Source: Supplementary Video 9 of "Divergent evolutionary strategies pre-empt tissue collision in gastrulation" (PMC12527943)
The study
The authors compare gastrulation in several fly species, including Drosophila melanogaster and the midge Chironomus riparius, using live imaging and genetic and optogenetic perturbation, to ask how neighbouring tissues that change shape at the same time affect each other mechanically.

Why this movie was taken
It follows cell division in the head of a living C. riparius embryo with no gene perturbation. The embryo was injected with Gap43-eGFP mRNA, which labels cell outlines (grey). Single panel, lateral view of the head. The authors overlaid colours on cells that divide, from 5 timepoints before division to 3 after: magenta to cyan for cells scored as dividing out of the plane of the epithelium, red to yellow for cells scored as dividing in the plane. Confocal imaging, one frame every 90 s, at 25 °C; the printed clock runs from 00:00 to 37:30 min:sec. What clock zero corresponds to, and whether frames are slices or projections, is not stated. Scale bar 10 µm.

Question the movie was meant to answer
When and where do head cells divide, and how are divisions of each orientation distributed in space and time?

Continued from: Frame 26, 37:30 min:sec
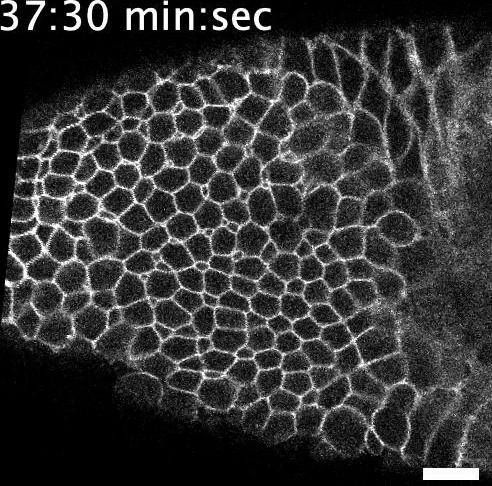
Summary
The head epithelium of this midge embryo is carried and stretched by tissue flow, then adds a patterned wave of mitoses. For the first 13:30, no scored cell divides. The trunk-side sheet moves toward one lateral margin at about 1 µm/min, quickens to 2–3 µm/min by 12:00, peaks near 3.5 at 16:30, slackens from about 24:00 and is almost still at the end. Its cells elongate with little neighbour exchange. Anterior cells round up from about 10:30, squeezing interphase neighbours.

From 15:00 to 27:00, 27 cells complete scored out-of-plane divisions. Rounding expands them from about 34 to 50 µm²; within about 90 s after the scored division frame they are typically back near 34, without a visible sister. From 16:30 to 33:00, 26 cells divide in plane, leaving two surface daughters that crowd neighbours; mothers of about 55 µm² leave pairs that together still cover about 50 µm² 3 min later. Pairs caught in a shared outline were separated by a border about 90 s later. Out-of-plane division therefore gives back the surface that rounding borrowed, while in-plane division beside it keeps most of it. By 37:30 many small, angular cells pack the head, and an untagged cell is still in cytokinesis.

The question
The movie answers this largely for timing and surface position, but only partly for orientation. Out-of-plane divisions start anteriorly at 15:00, later extend away from the stretched margin, and end by 27:00. In-plane divisions begin at 16:30 beside that cluster, toward the stretched margin and trunkward, then advance along the trunkward front until 33:00. The two groups overlap in time but occupy largely separate, adjoining regions, clearest at 12:00 and 19:30; 27:00 shows the late in-plane front. In-plane sisters are visible directly. Out-of-plane orientation rests on the authors' overlay and missing surface sisters, because no spindle or basal daughter is seen. Unscored mitoses at the edges make the totals minimum counts.

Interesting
1. Early in-plane axes lie near the flow, but from 22:30 several diverge, most strongly at 24:00 as the flow slackens, and mother shape predicts some poorly. In *Drosophila* head domains, separation from the invaginating mesoderm randomises division axes [PMC9262390], so tissue pull may bias spindles here too. The variation is clear; the cause is not. Imaging spindles while cutting or optogenetically relaxing the trunk-side sheet would test this.

2. Mitosis stops against elongated trunk-side cells, which carry no tags and show no clear division at 19:30 or 27:00. The authors' wider view of this species places the head–trunk boundary at such a change in cell shape. This could be a patterned limit, or stretch could delay mitotic entry. I am fairly sure of the boundary in this view, but not of its cause. Cell-cycle reporters and head-patterning gene knockdown, with and without altered stretch, would help.

3. By 37:30 tissue beyond the trunkward front has become hazy while the adjoining head stays crisp. The trunk sheet may have bent or changed depth, perhaps absorbing compression, but embryo roll or focus is equally possible. Out-of-plane division has been proposed to relieve compression in flies lacking a cephalic furrow [PMC12527948]; this movie measures surface area, not stress. Deep volumetric imaging with a fixed reference, repeated with out-of-plane division blocked, would test both.

